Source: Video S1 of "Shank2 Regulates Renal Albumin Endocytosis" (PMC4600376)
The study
The authors ask whether Shank2, a large scaffolding protein first found at neuronal synapses, has a role in how kidney cells (podocytes and proximal tubule cells) handle albumin. They use cultured podocytes and compare wild-type with Shank2 knockout mice.

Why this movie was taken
It is the wild-type recording, for comparison with a knockout one. The exposed left kidney of an anaesthetised 10- to 16-week-old mouse is imaged by intravital multiphoton microscopy (40x water objective). Recording starts before any dye is given, and the tubules have their own autofluorescence. Hoechst (blue), which stains nuclei, and then FITC-labelled bovine serum albumin (green) are injected through a jugular vein catheter. Single panel; one image every 2 s. The file has 85 frames; whether all acquired images were kept is not stated. No clock, scale bar or genotype label is visible in the frames shown; genotype comes from the caption.

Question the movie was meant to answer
Where and when do the blue and green signals appear in the kidney tissue after injection, and how do they change with time?

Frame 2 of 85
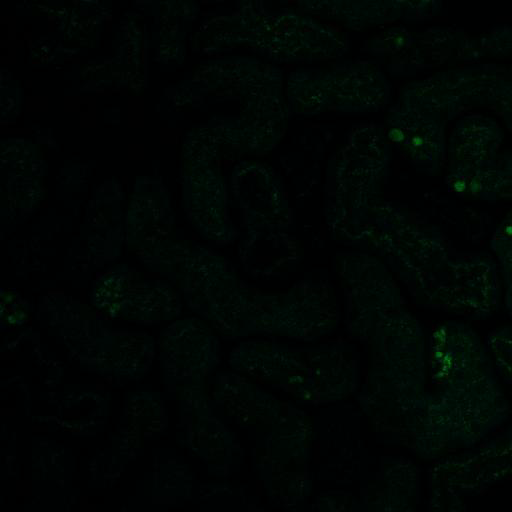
The outer cortex of a living mouse kidney is filmed here before any dye has arrived, so the tubule cells are showing only their own fluorescence. The wider segments with a diffuse glow are probably proximal tubules, whose cells are packed with mitochondria and lysosomes; NAD(P)H, flavins and lysosomal pigment are the likely sources. A few fainter profiles with dark centres may be distal or collecting segments. Intensely bright round bodies and clusters within some tubules are probably lysosomes or lipofuscin-like deposits. Because they precede the injection, they cannot be counted later as albumin uptake.

Peritubular capillaries run in the dark seams between tubules, where unlabelled plasma gives no signal; no nuclei are distinguishable either, as expected without Hoechst. No glomerulus can be identified.

Normally, glomeruli hold back most plasma albumin, and proximal cells recover what leaks through by megalin- and cubilin-mediated endocytosis at the brush border, then send it to lysosomes or, in part, perhaps back to blood. The injections will test this route: Hoechst should leave the blood and bind nuclear DNA, while FITC-albumin should first mark capillary plasma and only then, if filtered and captured, the apical side of proximal cells. This wild-type record sets the reference for judging Shank2 loss.

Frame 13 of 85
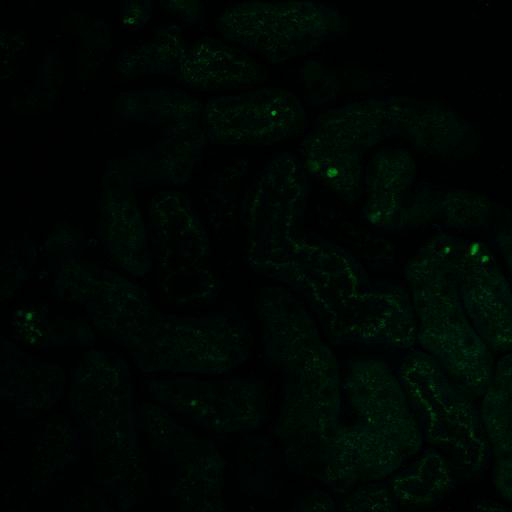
The tubules are still at their pre-dye baseline: the peritubular capillaries remain as dark as before, so no FITC-albumin has reached the plasma here, and no nuclei show Hoechst. The kidney itself has moved, probably with breathing or handling of the animal. The field blacked out at frames 3-5 and recovered by frame 6 at a slightly different depth; the tubules then drifted together over frames 11-13. The granule cluster in one broad tubule was lost on that recovery, so it left the optical plane rather than being degraded by its cells.

This plane shows the lumen borders of several tubules more clearly, outlined by bright grains. These are probably autofluorescent lysosomes or other vesicles near the apical surface. That matters for the albumin test, since a bright apical rim exists before any tracer and only a gain over it would suggest uptake. Small round gaps in some tubule walls may be unlabelled nuclei, which Hoechst could confirm.

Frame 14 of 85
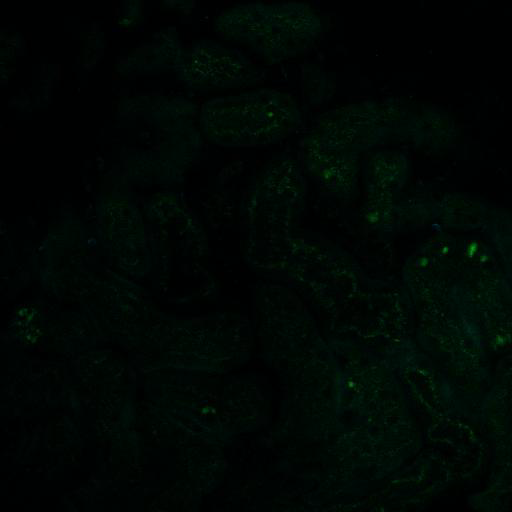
The first Hoechst is probably reaching the tubules here. A faint diffuse glow, absent one frame earlier, traces parts of the outer, basal edges of several tubules and a strip across one broad tubule. Blood-borne dye would meet the basal side first, so entry from the peritubular capillaries fits. The kidney has also shifted in depth, as shown by tubules that lose their glow elsewhere, so collagen of the capsule newly in focus, giving second-harmonic or autofluorescent signal, could contribute to the fine streaks. FITC-albumin is a poor candidate, because it should fill the capillary network sharply and the seams stay dark.

Granules appear in some tubules and the grainy lumen borders change shape within one frame step, too fast and too uneven for endocytosis, so they reflect re-sectioning. Round gaps in the tubule epithelium, probably nuclei, remain unstained. Two tiny specks at tubule edges could be the first Hoechst-stained nuclei, and only persistence and spread would tell.

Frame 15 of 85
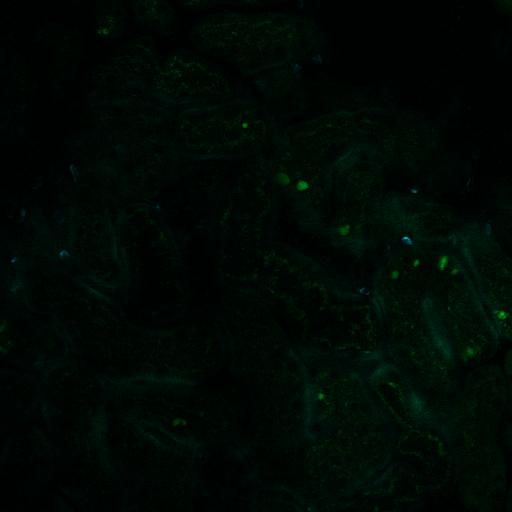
Hoechst is now probably entering the tissue from the blood side, marking scattered cells in the seams first. The two specks of the last frame persist, move with the neighbouring tubules and brighten, and several others now appear beside tubule edges, some as small crescents or partial rings. That makes noise unlikely and fits flattened nuclei of capillary endothelial or interstitial cells, which blood-borne dye would meet first.

The diffuse glow has sharpened into bands along the basal edges of many tubules, in places as two parallel lines with the dark capillary seam between them. The strip in the broad tubule has brightened too. This is probably dye entering tubule cells across their basal membrane before it accumulates on their DNA, although movement of the plane and some capsular collagen could contribute. The seams themselves stay dark, so no FITC-albumin is filling them.

The bright granules keep their arrangement while shifting together, and so remain pre-existing autofluorescence. Tubule nuclei still look unstained.

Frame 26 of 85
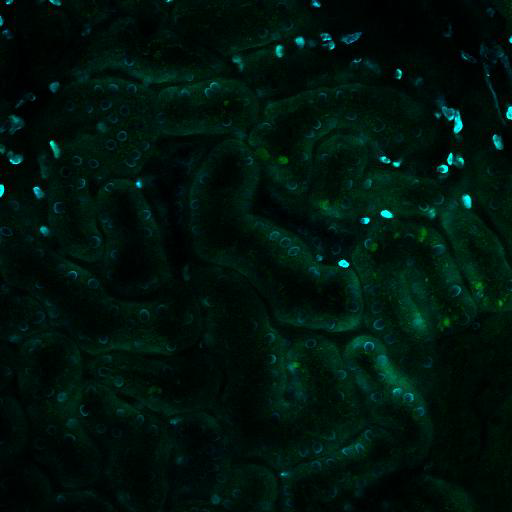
Hoechst is now moving from the blood side into the tubule epithelium. Scattered nuclei between tubules, probably endothelial or interstitial cells, brightened quickly by frame 17 and kept gaining. Tubule nuclei became widely recognisable only around frames 22-26, as faint rings and crescents in the walls. This confirms that at least some of the earlier round gaps were nuclei. The delay fits dye crossing the capillary wall, basement membrane and basolateral membrane; efflux pumps may also slow loading. The rings probably reflect DNA-rich chromatin at the nuclear edge.

The tubule cytoplasm glows increasingly in both channels, often most along the basal edge, which continues the entry of Hoechst from the blood side; slight refocusing may contribute. One group of tubules drifting in at the edge of the field is an exception. It keeps a faint glow like that before dye and shows no clearly stained nuclei, so little Hoechst has reached or stayed in its cells.

The seams holding capillaries stay dark, so the glow is not evidence of FITC-albumin. The old granules persist as autofluorescence.

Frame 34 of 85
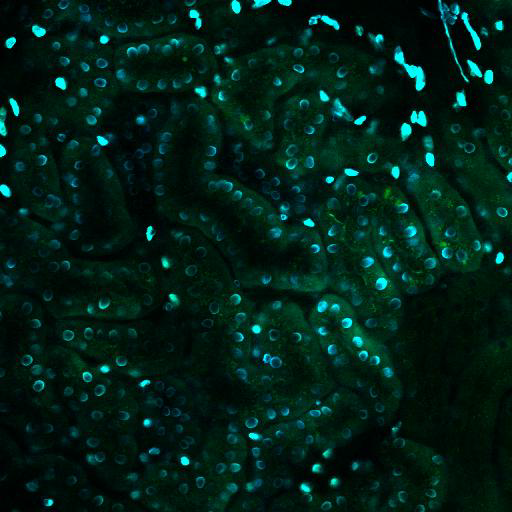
Hoechst is now loading nuclei throughout the tubule epithelium. From frame 26 to 33 the tubule nuclei brightened steadily, sharpening from faint arcs into rings and crescents, as expected while dye keeps crossing from blood and accumulates on DNA. Interstitial or endothelial nuclei remain brightest, many apparently at display saturation, so their further uptake is hard to judge. Tubules load unevenly: one narrow segment has especially bright nuclei, perhaps from better local perfusion, weaker dye efflux or depth.

The jump at frame 34 coincides with a tissue shift, so many newly visible or brighter nuclei, and the fine threads and grains replacing larger granules in one tubule, probably reflect a new plane.

Some dark areas between the glowing tubules now contain crowded, faint nuclei. I was wrong to treat all such areas as capillary seams; some are probably distal or collecting segments with little autofluorescence. The narrow seams remain dark, so FITC-albumin has still not visibly arrived.

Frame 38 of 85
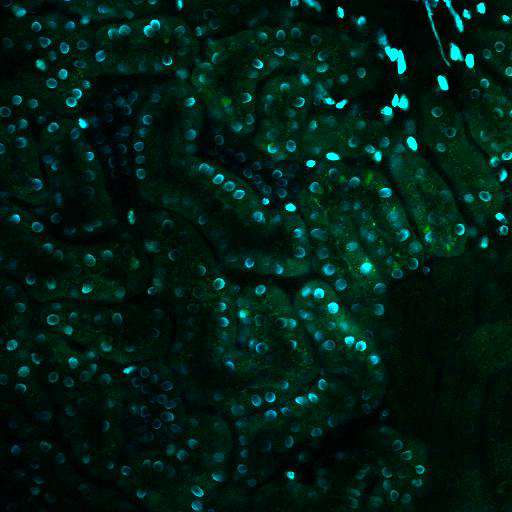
Hoechst has reached nearly every cell type in this plane, and its loading is now hard to separate from slow movement of the kidney. The tissue drifts steadily in one direction while the focus changes. Some saturated interstitial nuclei drop out and other tubule nuclei come into view, so their loss or gain is not dye washout or sudden uptake. Many proximal nuclei that stay in view change only modestly, as expected if fast entry is giving way to slower accumulation on DNA.

Closely packed nuclei now show more clearly in the segments that lack cytoplasmic glow. This strengthens their reading as distal or collecting epithelium, although their arrangement alone does not exclude a glomerular tuft. They remain dimmer than proximal nuclei, perhaps from slower loading or efflux.

The granules and short threads in neighbouring proximal tubules travel with their cells without a sustained gain, and the capillary seams remain dark. FITC-albumin therefore still has not visibly reached the plasma here.

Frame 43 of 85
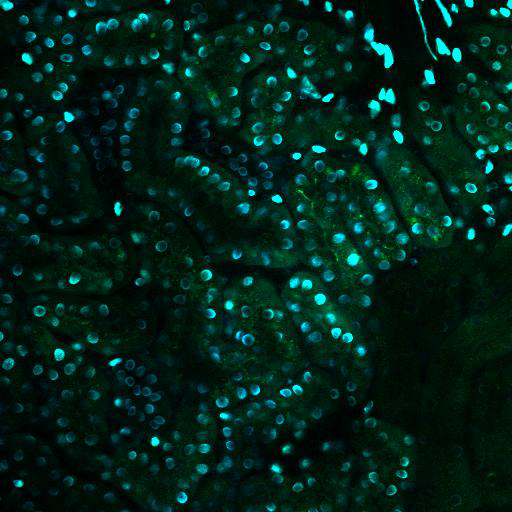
Hoechst probably continues to accumulate on nuclear DNA, though much of this interval's gain reflects a new optical plane. Many nuclei sharpen or appear together over frames 39 and 40. From frame 40 to 43 those that stay in view change little, including the crowded nuclei of the presumed distal or collecting segments, which fits slow loading late in the dye's entry.

One neighbouring region stands apart: tubule outlines are faintly visible there, but almost no nuclei are stained beyond a few dim rings. Its glow is close to that of tubules before any dye, whereas the surrounding cytoplasm has brightened with Hoechst, and the border between them is abrupt. Depth or light loss through overlying tissue would dim native fluorescence as well, so the cells there have more probably received or kept little dye. Poor local perfusion during the dye's passage, slow entry and strong efflux all remain possible.

The fine thread in one proximal tubule, blurred at frame 38, is sharp again at frame 39 and then holds steady, so it was brought back into focus rather than formed by albumin endocytosis. The capillary seams remain dark, so FITC-albumin is still not detectable in plasma.

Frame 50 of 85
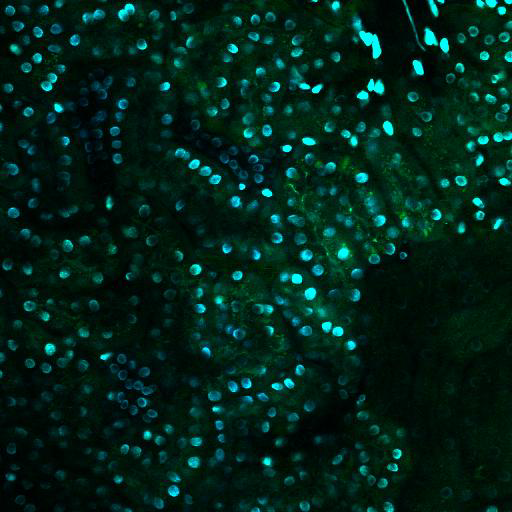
FITC-albumin is probably beginning to enter the peritubular capillaries. From about frame 48, seams that were dark between tubules gain signal in the FITC channel while staying equally dark in the Hoechst channel, so they soften and partly vanish. Refocusing alone should blur both channels together. The gain is faint and individual vessels cannot yet be followed, so this is an early and tentative sign of tracer in plasma.

Hoechst loading is close to a plateau in the best-stained cells, while some slower tubule nuclei still seem to gain. Several proximal nuclei change from partial rings to fuller, mottled discs, as expected if dye now reaches DNA deeper in the nucleus. In mouse cells generally, AT-rich chromocentres bind Hoechst strongly and give a patchy look. The kidney drifts a little, so some of this filling could come from cutting the nuclei at another level. The crowded nuclei of the presumed distal or collecting segments stay dim, and the poorly stained region shows only a few faint rings.

The proximal threads and granules persist without a sustained gain.

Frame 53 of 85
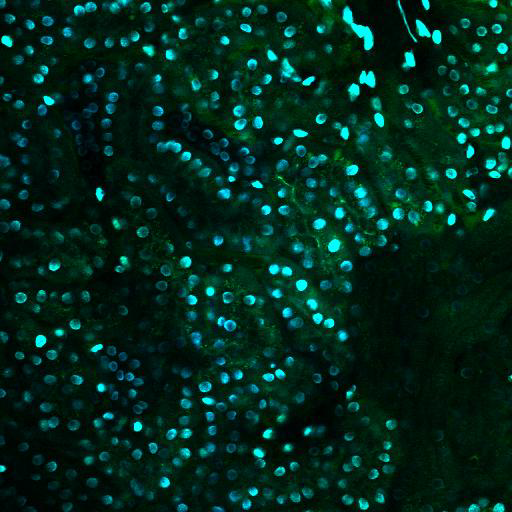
FITC-albumin is arriving in the peritubular capillaries, still faintly. Formerly dark seams between proximal tubules continue to fill over frames 51-53, and by frame 53 some form weak bands, a few with fine cross-stripes. The gain appears in the FITC channel beyond what the nuclei and cytoplasm add, so it is probably tracer in plasma, although the plane is moving too.

Little new Hoechst uptake can be claimed, because the kidney keeps drifting and shifts in depth, most clearly at frame 53. Several tubule nuclei sharpen or appear together in that step, too abruptly and widely for dye crossing membranes. Rings, capped nuclei and filled discs still coexist, so the filling I linked to dye reaching deeper DNA at frame 50 may owe much to where each nucleus is cut. The crowded nuclei of the presumed distal or collecting segments remain dim, and the poorly stained region still shows only faint rings.

In one proximal tubule, the fine thread fades at frames 51-52 and returns at frame 53 in the same place relative to its neighbours. Endocytosis would not remove and rebuild it within seconds, so it is a fixed structure moving through focus, possibly a narrow lumen edged by autofluorescent apical vesicles.

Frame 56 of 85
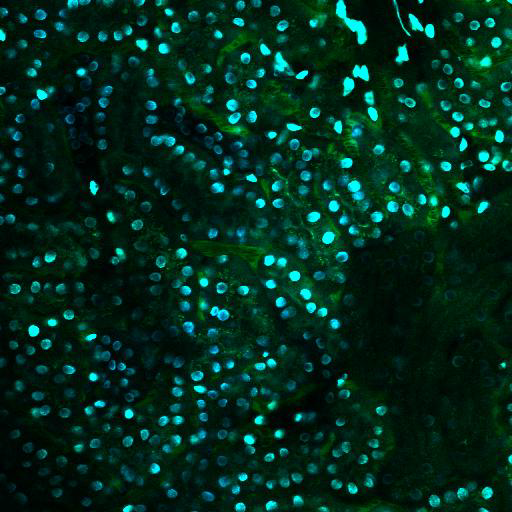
FITC-albumin in the peritubular capillaries now becomes unmistakable. Between frames 55 and 56, narrow branching bands between the tubules brighten across much of the field, while neighbouring nuclei keep nearly the same shape and focus, so a new optical plane is unlikely to explain all of it. The bands were already faintly present and this is a step up in a gradual rise. Some carry fine cross-stripes, probably the shadows of red cells, which exclude the tracer, sweeping past during the line scan; that would mean blood is flowing.

Weak bands also appear in the poorly stained region, so some plasma reaches it now. That does not show how well it was perfused while Hoechst was circulating, so late or reduced delivery of the dye remains a candidate for its faint nuclei, beside slow entry or efflux. The crowded-nuclei segments show no filling capillary loops, weakening the glomerular alternative.

Proximal lumens and apical granules show no matching gain, so the albumin is still in blood, with no visible filtration or uptake.

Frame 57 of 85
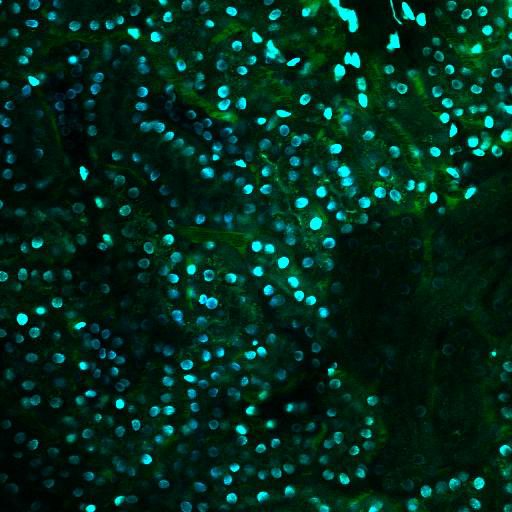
FITC-albumin is still filling the peritubular capillaries, but unevenly over this single step. The bands between tubules persist as the kidney lurches sideways and keep their places beside the same nuclei, which supports vessels rather than a passing change of focus. The clearest gain is in the poorly stained region, where vessel contrast nearly doubles: a straight branch running into it becomes traceable and bands there now also outline tubules. Its vessels have lagged slightly behind those outside, which fits slower local flow, though depth could contribute. Plasma reaches the region now, but its perfusion when Hoechst passed is unknown.

Other bands hold steady or dim slightly, so gain is not uniform; local flow, passing red cells and small depth changes could all contribute. The cross-stripes remain in several vessels, consistent with red cells still moving through them.

The proximal thread and grains show no distinct gain and no lumen fills, so albumin is still seen only in blood, without visible filtration or uptake. Hoechst-stained nuclei are essentially unchanged.

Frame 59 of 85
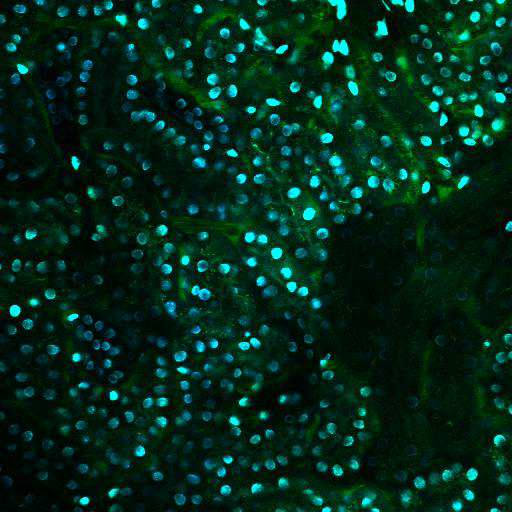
FITC-albumin continues to build up in the peritubular capillaries, but by small, uneven steps. In the poorly stained region, the straight branch entering it, another long narrow vessel and a branching vessel near its far edge become somewhat easier to trace, and the junction where several vessels meet at its border brightens. These vessels keep their places beside the same nuclei as the kidney drifts, so plasma tracer is the likeliest cause, with slight refocusing contributing. Such a gradual rise would fit a slow injection, or tracer mixing into circulating blood, better than one sharp bolus front.

Elsewhere, one vessel between two tubules brightens at frame 58 and partly dims at frame 59. Its cross-stripes change too, probably as red cells pass, so the dimming need not mean albumin is leaving.

The tubule interiors stay dark beside the filled vessels, and the proximal threads and grains only sharpen slightly. Neither filtered albumin nor uptake is detectable yet, and Hoechst staining shows no clear gain.

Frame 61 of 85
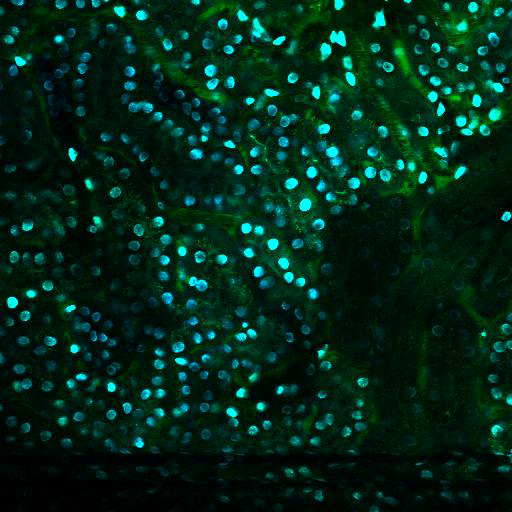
FITC-albumin is still accumulating in the peritubular capillaries, and the network now looks more connected. The vessel between two tubules near the best-stained nuclei brightens at frame 60 and can be followed further at frame 61. The branch entering the poorly stained region now joins the border junction more clearly and forks deeper inside, and the branching vessel at that region's far edge also gains. Nearby nuclei keep their arrangement and change little, so rising plasma tracer is the best explanation, with some contribution from drift and focus. Cross-stripes still shift from frame to frame in a neighbouring vessel, consistent with red cells passing.

The last part of the scan at frame 61 goes dark and its nuclei are drawn into streaks. The kidney probably jerked during that sweep, perhaps with a breath, so this is not loss of dye or perfusion.

Proximal lumens remain dark, and the threads and apical granules show no distinct gain, so neither filtered albumin nor its uptake is visible yet.

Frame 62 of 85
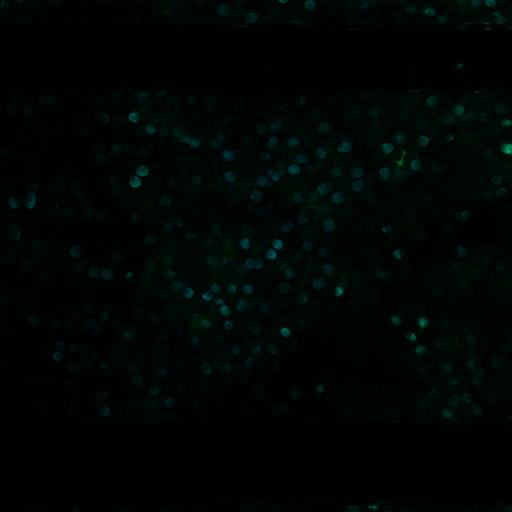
The kidney has been displaced abruptly, so this frame reports tissue movement rather than a change in albumin or Hoechst. Two broad bands of the scan lose nearly all signal, with nuclei smeared at their edges, which fits the tissue leaving focus in jerks, probably with breaths. This continues the disturbance that began late in frame 61.

Between the bands, nuclei are still round but much dimmer and differently arranged, so another, perhaps deeper, plane is probably in view. A change in detector gain or laser power, or poorer optical contact, could add to the dimming. DNA-bound Hoechst would not leave the whole tissue in about two seconds. The capillary network is no longer traceable for the same reasons, so its disappearance does not show FITC-albumin being cleared or blood flow stopping.

One small forked thread stands out among a few tubule nuclei. It is probably a narrow lumen or autofluorescent apical material newly in focus. Its sudden appearance is not evidence of filtered albumin or uptake.

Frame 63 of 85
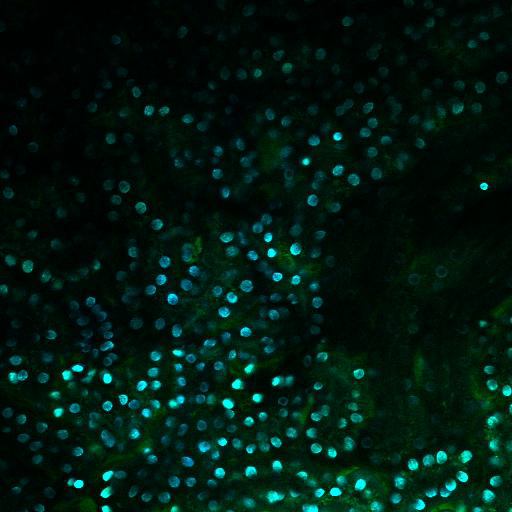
The kidney has settled back toward focus, and the Hoechst-stained nuclei return in a single step, confirming that the dye stayed on DNA through the disturbance. Dye loading could not restore so many nuclei within one frame. The tissue has not returned exactly to its earlier plane: many nuclei are cut as full, mottled discs, and staining fades toward one side of the field, probably because the tissue is tilted or partly out of focus. A poorly stained region with a few faint rings is visible again, probably the same one as before.

FITC-albumin is still in the tissue, seen as weak, partly cross-striped bands between the nuclei and along that region's border. The stripes are compatible with red cells passing, but one frame cannot show flow. The bands are fainter and more broken than at frame 61, which the new depth could explain without clearance from blood. No tubule lumen or apical rim shows a recognisable gain, so filtration and uptake remain undetected.

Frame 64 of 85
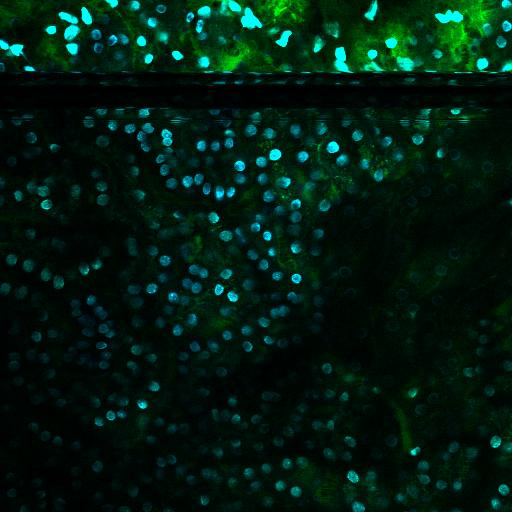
The kidney jerked again during this single scan, so different parts of the frame report different tissue depths. The first strip catches very bright, partly distorted nuclei and strong FITC-channel patches. The signal then collapses with smeared nuclei, and the rest returns near the previous plane, where the central nuclei keep much of their arrangement. The bright strip is probably shallower tissue that loses less light, although a laser or gain change could contribute. Because Hoechst and the FITC channel rise together there, it is not evidence of a surge of albumin, and tubule autofluorescence may be part of it.

Below the break, staining is now stronger in the centre and weaker deeper into the scan, as tilted or shifting tissue would give. A smooth band beside the poorly stained region is probably a capillary still holding FITC-albumin. Fine grains appear among the central proximal nuclei as those nuclei sharpen. They are probably vesicles or lysosomes brought into focus; albumin in them cannot be excluded, but one step does not show uptake.

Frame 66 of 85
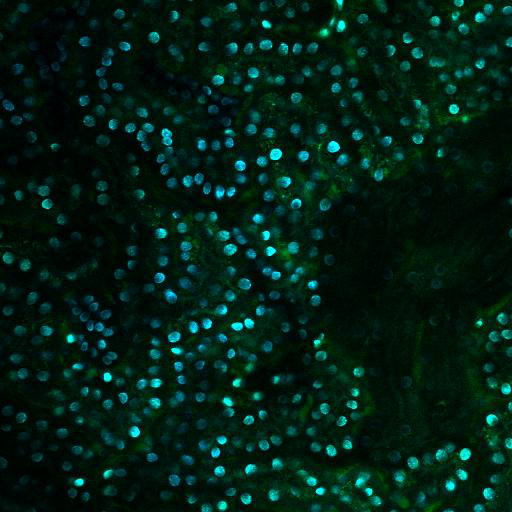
The kidney is settling after its jerks, and the tissue changes here come from depth rather than from new dye handling. Around the two brightest proximal nuclei, the cells keep the same arrangement from frame 64 to 66, so that part has returned to a stable plane. Farther along the scan, nuclei rearrange and brighten at frame 66, too fast for Hoechst uptake; the tissue there is probably still tilting or rising. The crowded nuclei of the presumed distal or collecting segment remain dim.

FITC-albumin probably persists in capillaries as weak bands along the border of the poorly stained region, but the smooth vessel beside it fades as the plane shifts, which does not show clearance. A bright curved structure newly in view probably combines elongated endothelial or interstitial nuclei with a small vessel.

The fine grains and short thread in the central proximal cells hold nearly steady over these frames. This favours pre-existing vesicles over active albumin uptake, though earlier capture is not excluded; no lumen visibly fills.

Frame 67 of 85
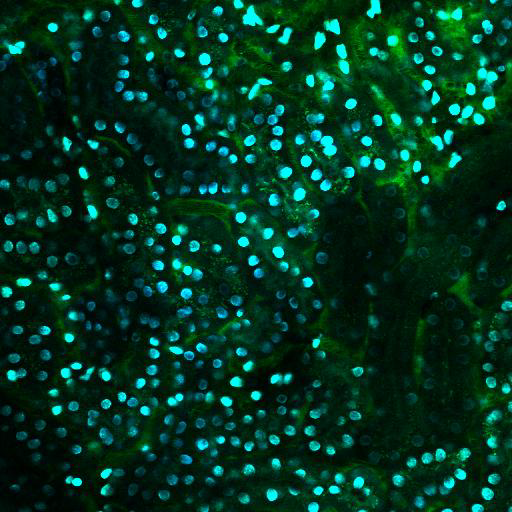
FITC-albumin is still circulating in the peritubular capillaries, and its apparent loss during the jerks was a loss of focus. In one step the junction at the border of the poorly stained region, the straight branch running into it and several vessels between other tubules reappear. Hoechst-stained nuclei brighten and sharpen at the same time, many to saturation, so the kidney has returned to a better-focused, probably shallower plane. Outside the poorly stained region the vessels stand out from their surroundings about as much as before the jerks, so no large delivery or loss of albumin is evident across the gap. Angular, very bright nuclei beside the vessels are probably endothelial or interstitial cells.

In the poorly stained region, tubule nuclei are now clear but dim rings, although the branch beside them keeps a distinct FITC signal. Such rings resemble the early stage of loading that other tubule nuclei passed through. This favours late or reduced Hoechst delivery, slow entry or strong efflux over depth alone.

Grains in several proximal cells also sharpen in this step. They are probably pre-existing vesicles brought into focus; early albumin capture cannot be excluded, but no lumen clearly fills.

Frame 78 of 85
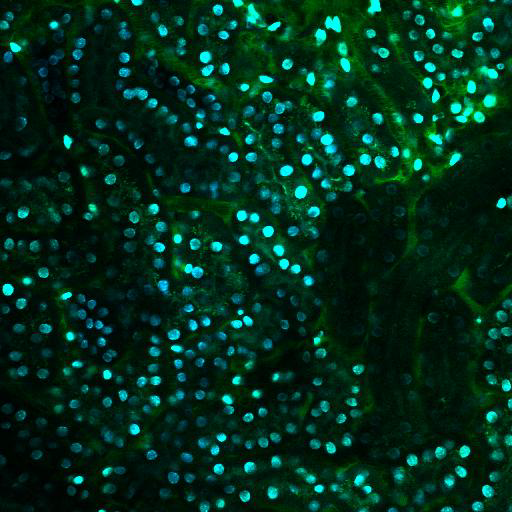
FITC-albumin reaches a near-steady level in the peritubular capillaries for about 20 s, with no resolvable passage into the tubules. From frame 67 to 76, the border junction and the branch entering the poorly stained region stay filled without a sustained gain. Cross-stripes persist in a neighbouring vessel, compatible with red cells still passing. Supply and loss of tracer may be roughly balanced.

From frame 77 this steady state begins to slip. Vessels dim slightly by frame 78, while a row of tubule nuclei beside a broad vessel fades over several frames, other nuclei come into view and that vessel becomes less distinct. The tissue hardly moves sideways, so it is probably sinking or rising slowly through the plane. This is not Hoechst leaving DNA or a capillary constricting.

Grains in the central proximal cells, some lined up as short threads probably along apical borders, hold roughly steady and then weaken with the changing plane. This again favours pre-existing vesicles over progressive endocytosis. Slow or sparse uptake could still go undetected over roughly 20 seconds, and no lumen visibly fills.

